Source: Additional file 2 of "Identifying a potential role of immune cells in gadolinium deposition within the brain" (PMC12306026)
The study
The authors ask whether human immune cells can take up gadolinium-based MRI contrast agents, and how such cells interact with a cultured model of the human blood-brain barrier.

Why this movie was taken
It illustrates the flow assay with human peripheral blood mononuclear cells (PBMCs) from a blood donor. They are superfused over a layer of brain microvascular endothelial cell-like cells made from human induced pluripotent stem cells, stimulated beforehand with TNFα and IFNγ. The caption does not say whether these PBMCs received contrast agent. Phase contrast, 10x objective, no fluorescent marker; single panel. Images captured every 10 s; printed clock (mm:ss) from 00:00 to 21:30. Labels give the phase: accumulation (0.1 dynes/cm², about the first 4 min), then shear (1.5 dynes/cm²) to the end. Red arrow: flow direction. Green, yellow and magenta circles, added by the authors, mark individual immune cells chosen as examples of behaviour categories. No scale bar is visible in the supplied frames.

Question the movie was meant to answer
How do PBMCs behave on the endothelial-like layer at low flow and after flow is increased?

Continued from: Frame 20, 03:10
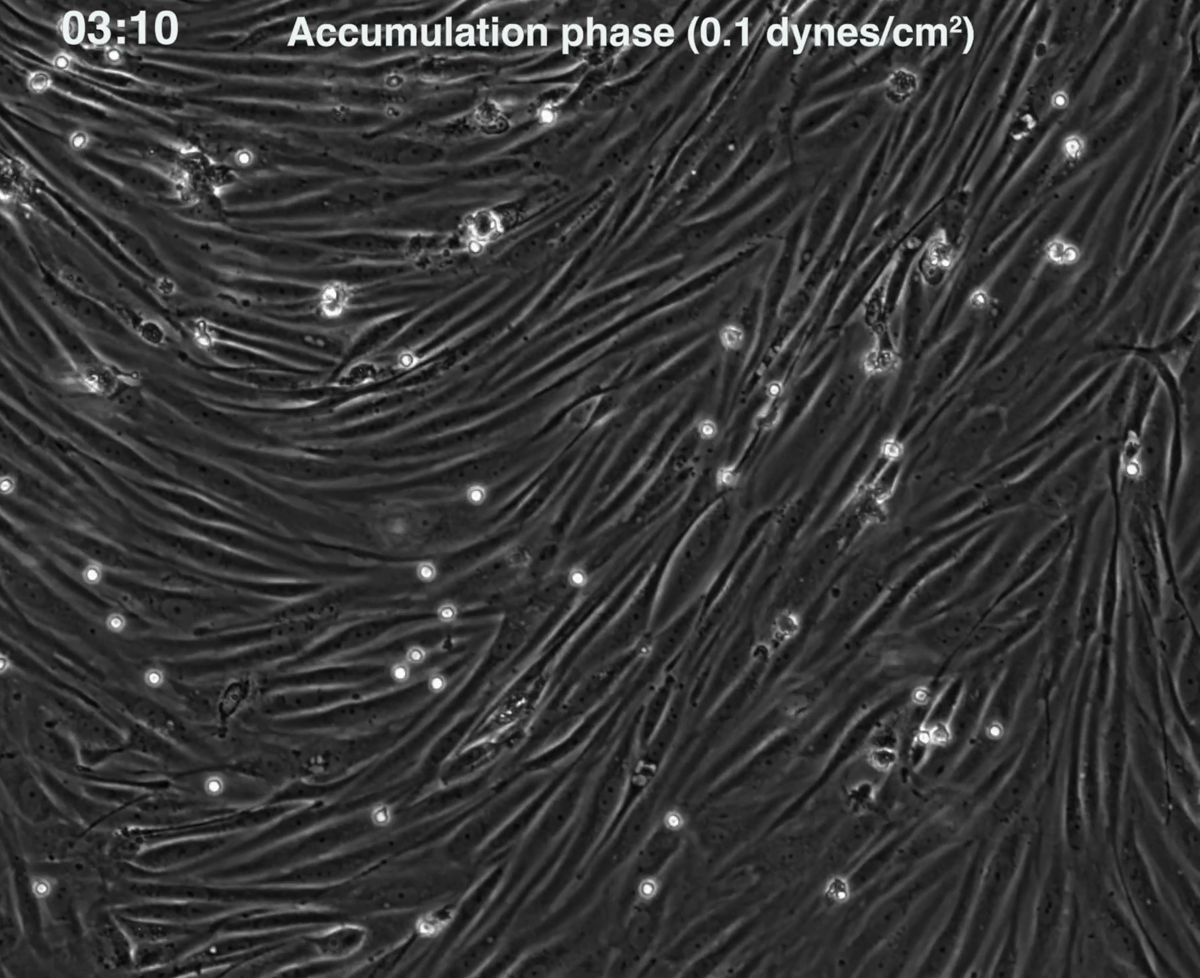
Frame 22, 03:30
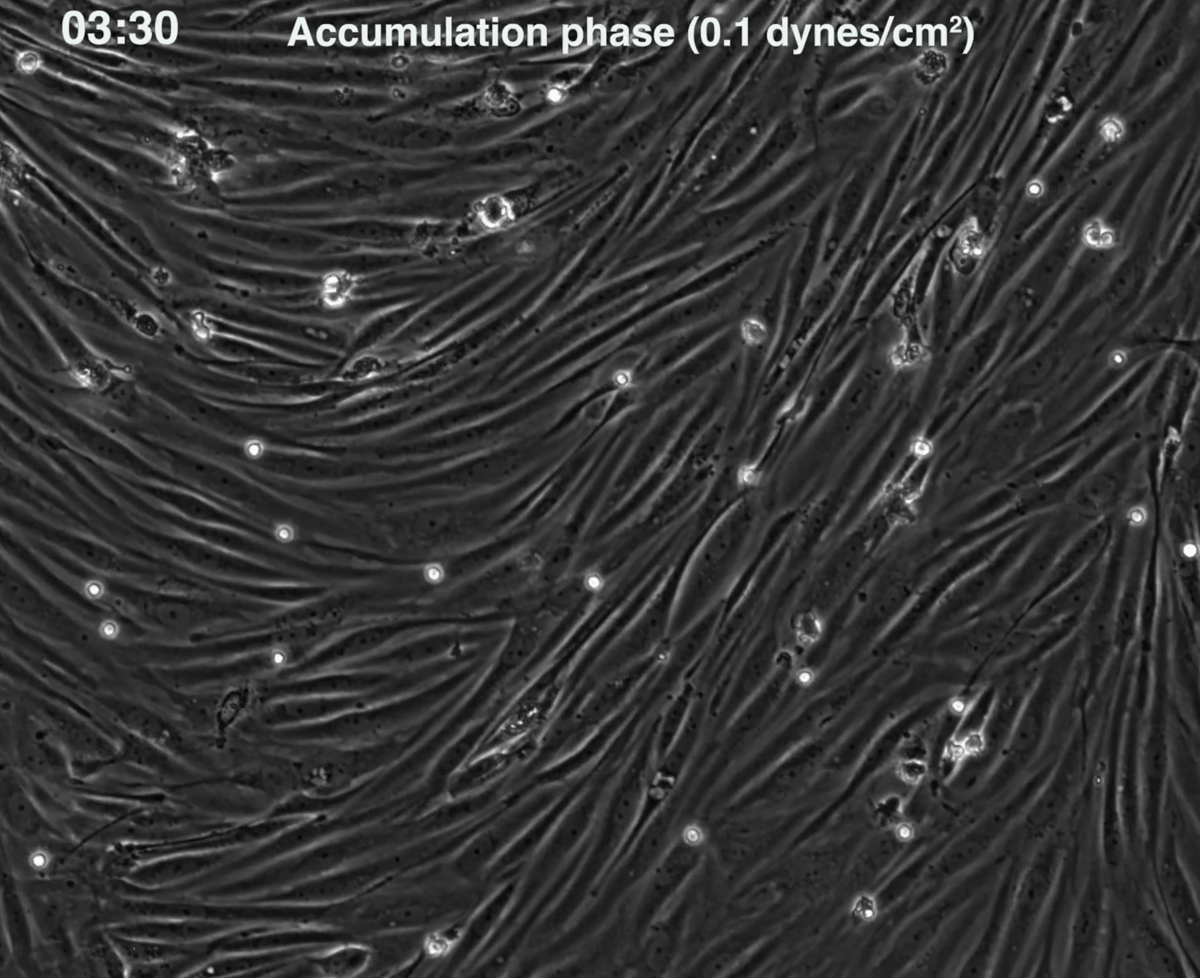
The inflamed layer gains two firm captures in its centre even as delivery thins. Two round PBMCs that landed in the broad central domain at 03:10 keep their places, within about a micrometre or two, through 03:30, while the loose group beside them is gone by 03:20 and was only passing. The strand-tip cell, the textured central cell, the one near the upper granular clump and the touching pair also hold, as does a PBMC beside a bright body in the lower upstream domain, new at 03:10.

Another cell, in the lower layer, holds from 03:10 to 03:20 but is absent at 03:30: a stay of at least 10 s does not guarantee firm arrest, probably because its bonds were too few or not yet reinforced.

The dim strand PBMC keeps its elongated outline after its round neighbour leaves, so overlap did not create the shape and flattening is likely. The cell beside the dark curved body remains broad and textured. Loose round PBMCs in the central region fall from about fourteen to eight during these 20 s, which may reflect uneven or declining delivery.

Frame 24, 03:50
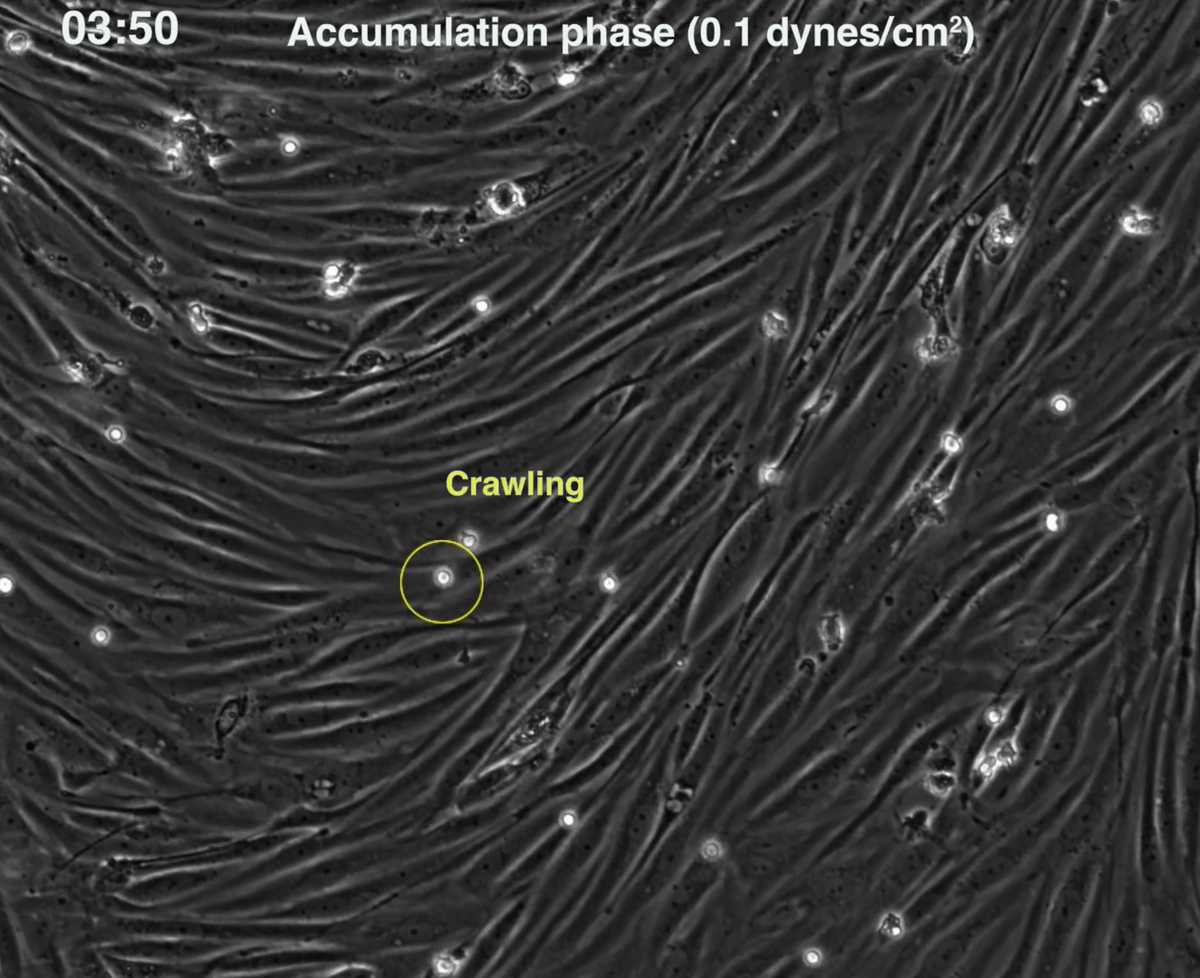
The held PBMCs still grip the inflamed layer while the stream around them thins. The cell the authors circle and label "Crawling", in place since 03:10, keeps its position relative to the endothelial borders from 03:30 to 03:50 and stays round and bright. The label therefore describes behaviour not yet visible here; so far this is arrest. In other brain endothelia, T cells polarise after arrest and then crawl on ICAM-1 and ICAM-2 (PMC8121105).

The neighbouring central cell, the strand-tip cell and the lower central cell also hold. The PBMC beside the dark curved body stays put with a broad, textured, dark-centred outline while nearby cells are sharp, so it has probably flattened in place under weak flow.

Several round cells, including two beside granular bodies in the lower layer, are gone by 03:40. A newcomer touches the central held cell at 03:40 but is gone at 03:50, when another lies beside the circled cell. Proximity still does not ensure capture.

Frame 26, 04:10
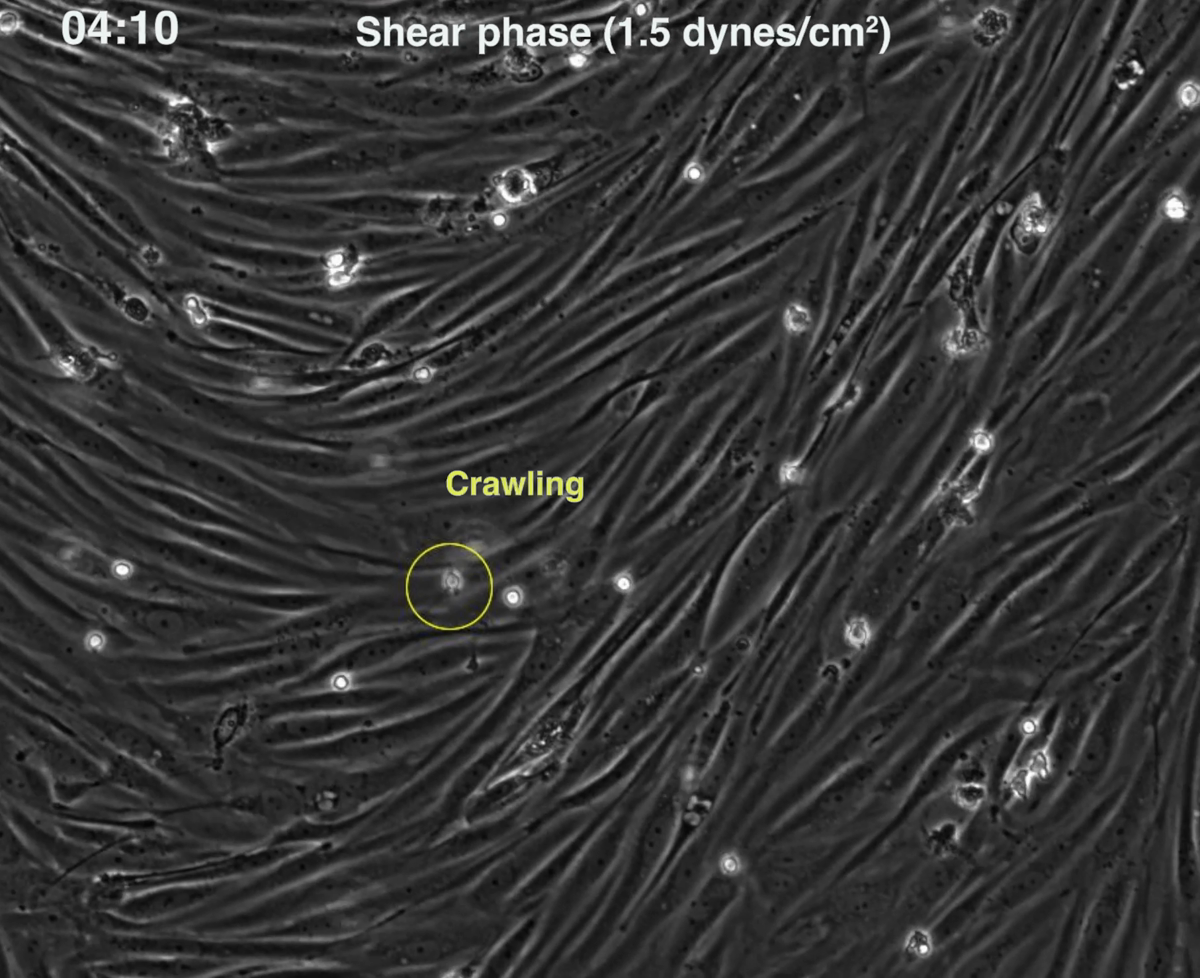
The circled PBMC is moving from round arrest into spreading. It loses its bright, smooth outline by 04:00 and looks dimmer, textured and slightly irregular at 04:10, while keeping its place relative to the endothelial borders. Nearby cells stay sharp, so a general focus change is unlikely. Flattening, probably through integrin-linked actin remodelling, would enlarge its contact and reduce drag; crawling is not yet visible.

The PBMC beside the dark curved body does the opposite: broad and dark-centred at 03:50, it is compact and bright again by 04:10. Its spreading was therefore reversible.

The central neighbour, the strand-tip cell and the lower central cell hold, with no mass detachment. The label turns to shear at 04:00, but the same recording is also published as Additional file 3 (captioned CD4+ T cells) with that label from 05:00. Loose PBMCs are still sharp near the wall at 04:10, so the stronger flow may not have arrived. Their neighbours' survival is not yet a test of firm adhesion.

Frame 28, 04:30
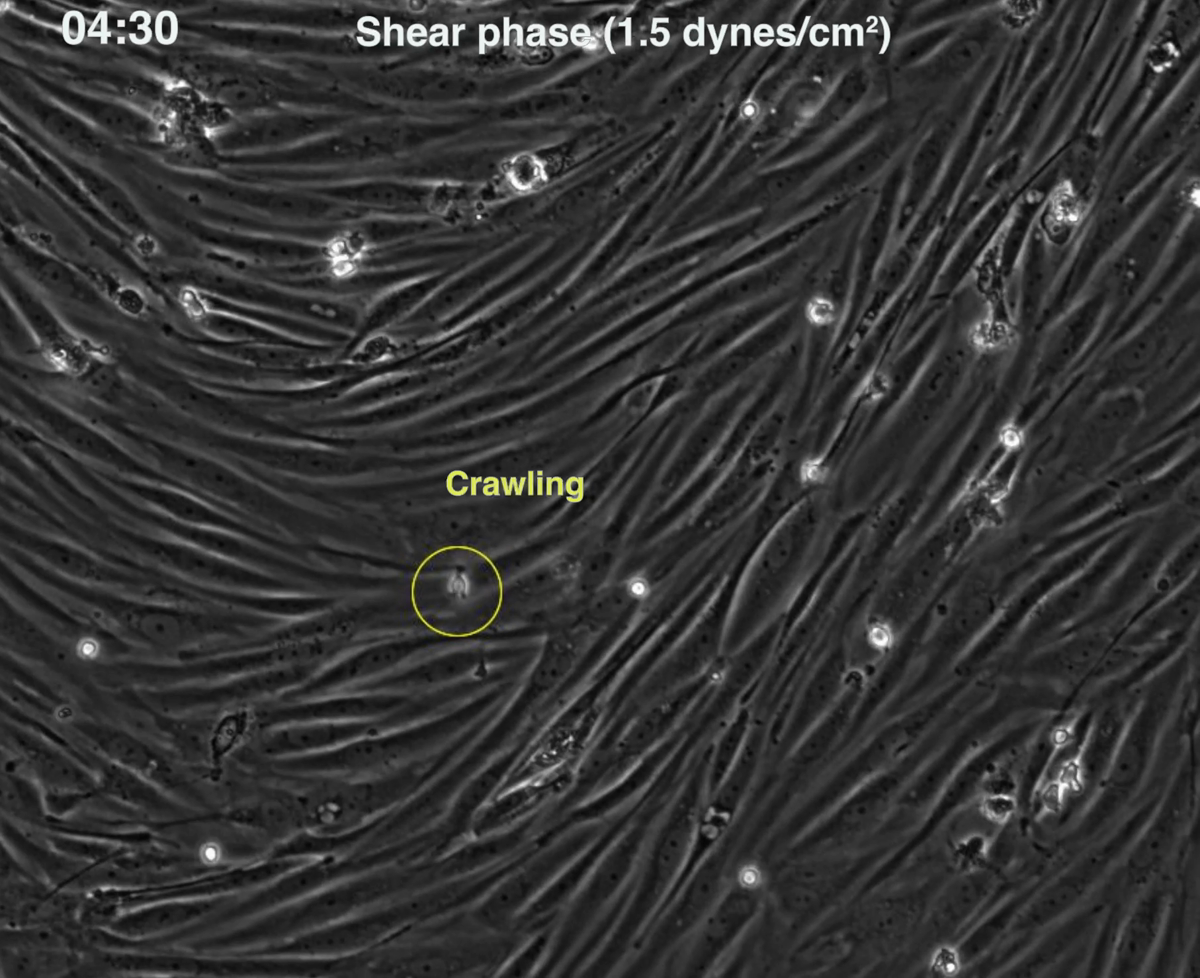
The arrested PBMCs keep their grip while the loose ones become rare. By 04:20 the round cell just beside the circled PBMC, another in the lower central layer and several in the upper layer have gone from their sites. The PBMC farther along from the circled cell, the strand-tip cell, the cell beside the dark curved body and the lower central cell keep their places relative to the endothelial landmarks, so none of the longer-held cells in the central region is lost.

Whether stronger drag is doing the sorting is unclear. Loose cells were already down to about four in the central region at 04:00, from about fourteen at 03:10, and about four remain at 04:20–04:30. Two round cells still appear near the central cell at 04:20 only, and one in the lower downstream layer shifts by less than a cell diameter in 10 s. Falling delivery could explain much of the clearing.

The circled PBMC stays dim and goes from irregular to more elongated and forked, strengthening the spreading interpretation. It may be extending protrusions and polarising, but it shows no net displacement. The endothelial-like layer stays intact, with no visible realignment.

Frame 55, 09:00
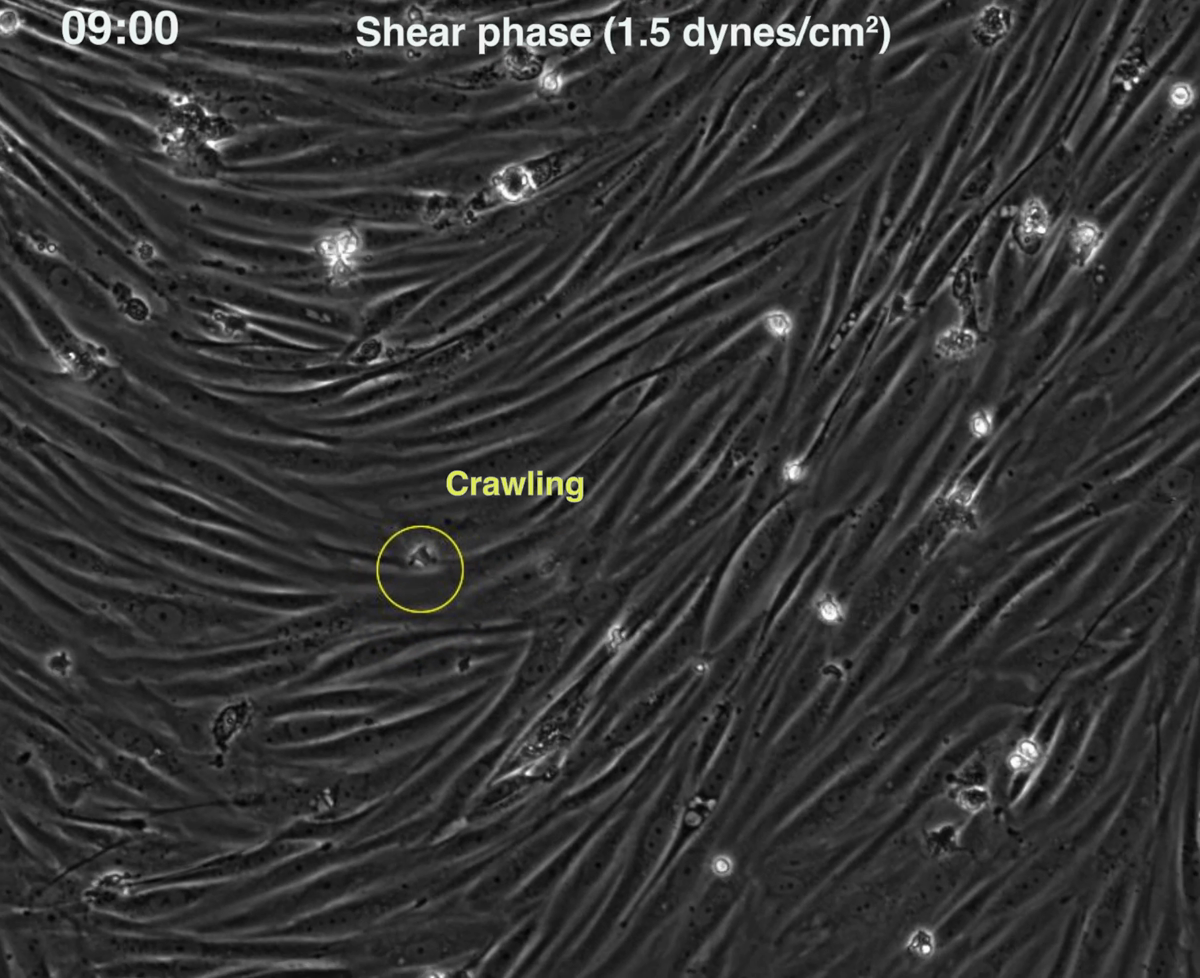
Several arrested PBMCs now spread and crawl under sustained flow, so the circled cell's label is borne out. It stays put until about 05:10, then crawls roughly two cell diameters downstream by 07:30, turns across the flow, and by 09:00 is heading back upstream. Its bent path is about five diameters long in four minutes and ends two from the start. It is dim and irregular throughout, as expected of a flattened, motile cell.

Its central neighbour stays round and bright until about 06:40, then dims, elongates and moves about two diameters along the strands. The flattened cell on the long strand travels about four diameters along it, partly upstream. The touching pair, still when last seen before 05:00, shifts about four diameters downstream while its lobes change shape. Paths this divergent argue against passive dragging for all of them; actin-driven protrusion with cycling integrin bonds is likely, though drag may move the pair.

A side-domain cell flattens after 07:30, while the lower central and strand-tip cells stay put. One round cell held since 03:10 vanishes between 05:00 and 05:10, probably washed off, and loose cells also stop appearing then. No PBMC is seen crossing the layer.

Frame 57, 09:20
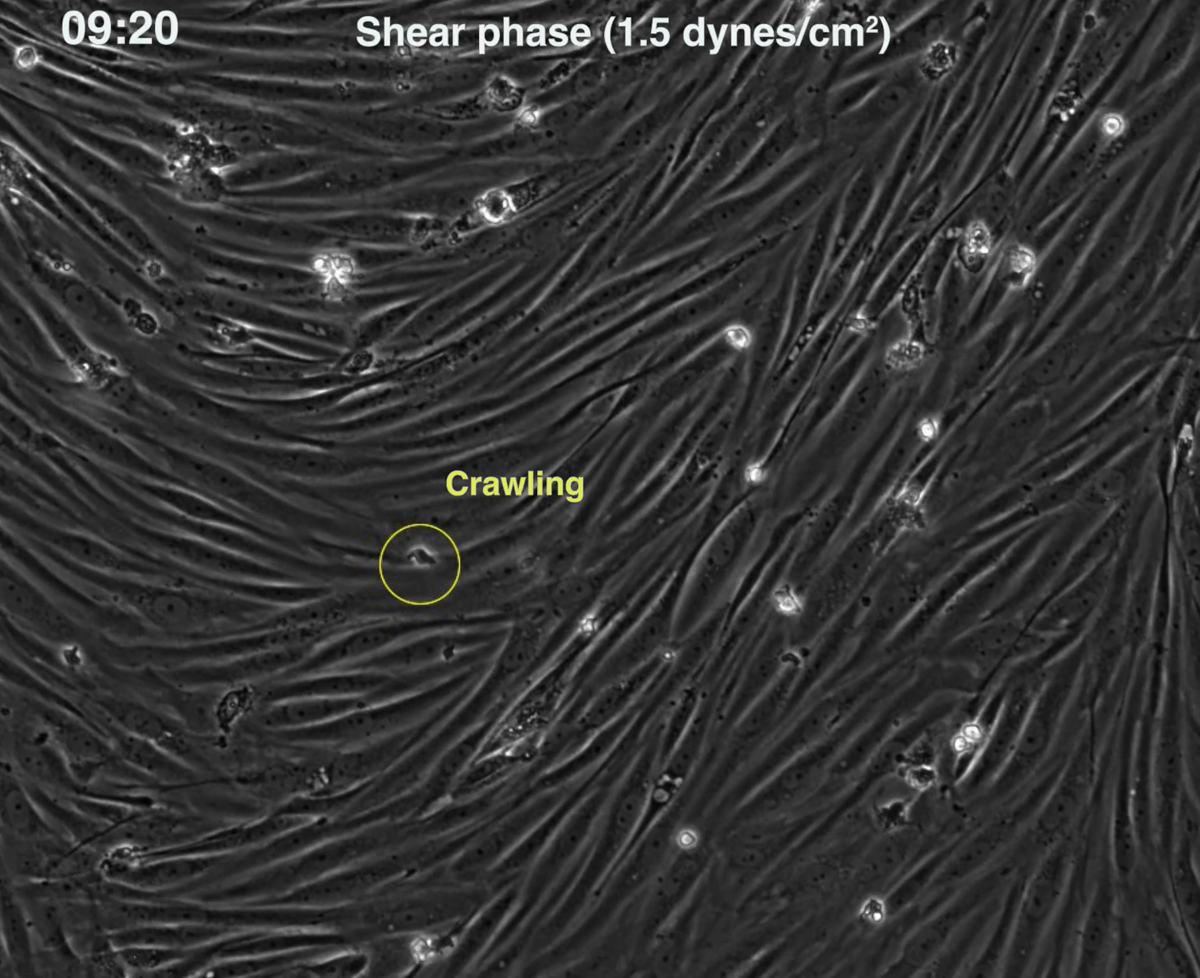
The circled PBMC keeps crawling while most of its neighbours stay anchored, so shear is now acting on a population with mixed behaviour. Measured against the surrounding endothelial borders and dark bodies, it advances by about half a cell length in 20 s, and its peaked, irregular outline becomes lower and more elongated. The step is directed upstream, against the drag, so passive pushing cannot explain it. Short steps with changing shape fit actin-driven protrusion at the front and integrin release at the rear.

The strand-tip cell and the lower central cell hold their places, so their bonds resist this shear. The central cell beside the dark curved body also stays put, but its outline turns more ragged, perhaps early probing or spreading. The irregular cell farther along the strand brightens with only a slight shift, suggesting a pause.

Cells newly seen at the margins are exposed by the widening view and are not evidence of fresh capture. No held cell in view clearly detaches, and the endothelial-like layer remains intact.

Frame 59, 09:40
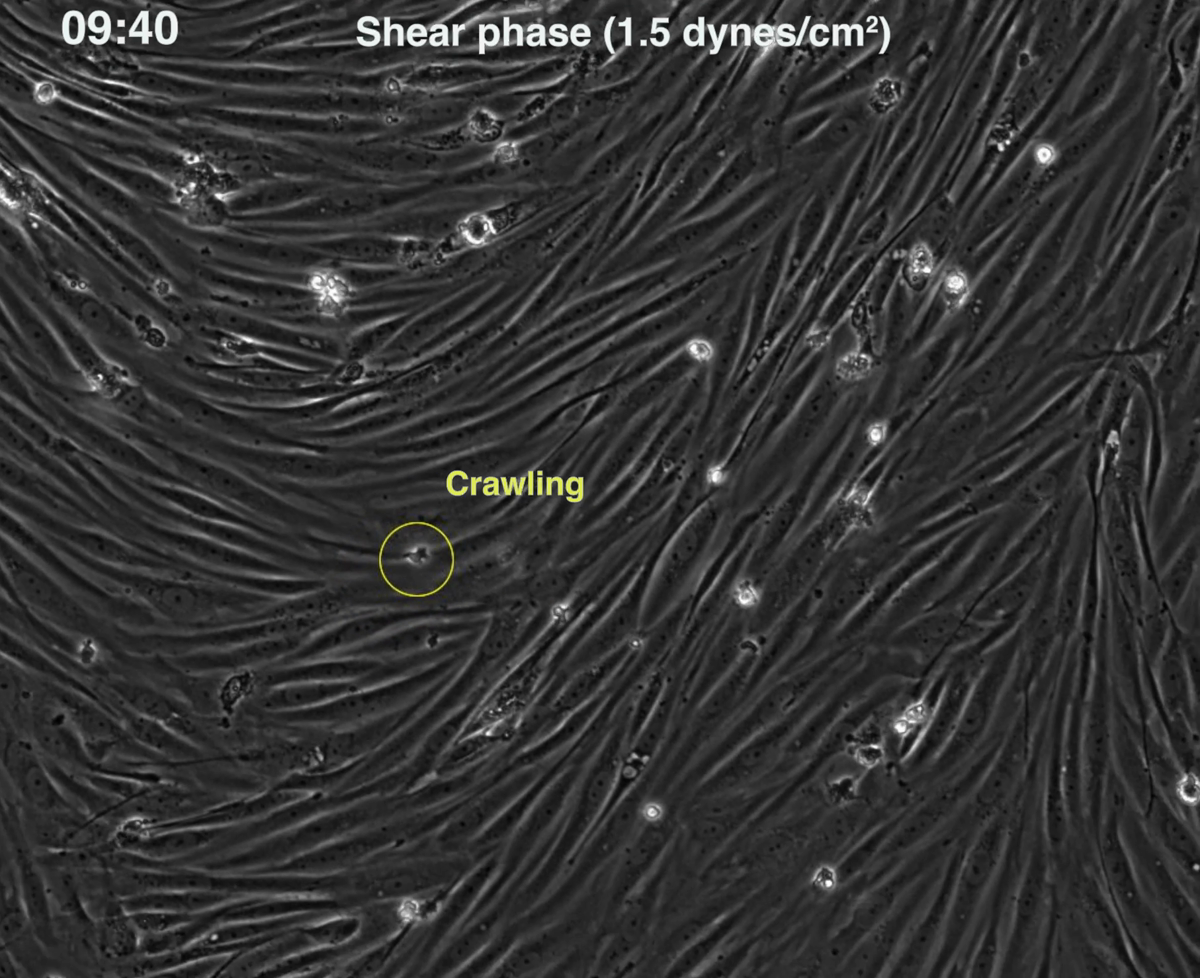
The circled PBMC continues to crawl upstream, while neighbouring cells adjust their contacts without leaving. Relative to the dark body and endothelial borders around it, it moves about half a cell length toward the central strands in 20 s, similar to its earlier pace. It lowers at 09:30, then becomes more angular with a thin point by 09:40, consistent with actin-driven extension and retraction. Crossing the layer would probably require more stable loss of the bright outline, and this is not seen.

Other PBMCs remodel in place. The double bright body in the lower upstream layer keeps its position but becomes longer and unequal, with one lobe dimming, so one partner may be flattening. The ragged central cell stays less bright than at 09:00, with small projections around its rim. The irregular strand cell dims again without much travel, so its brightening was probably a shape fluctuation during a pause.

The strand-tip and lower central cells stay anchored, and no held PBMC visibly detaches.

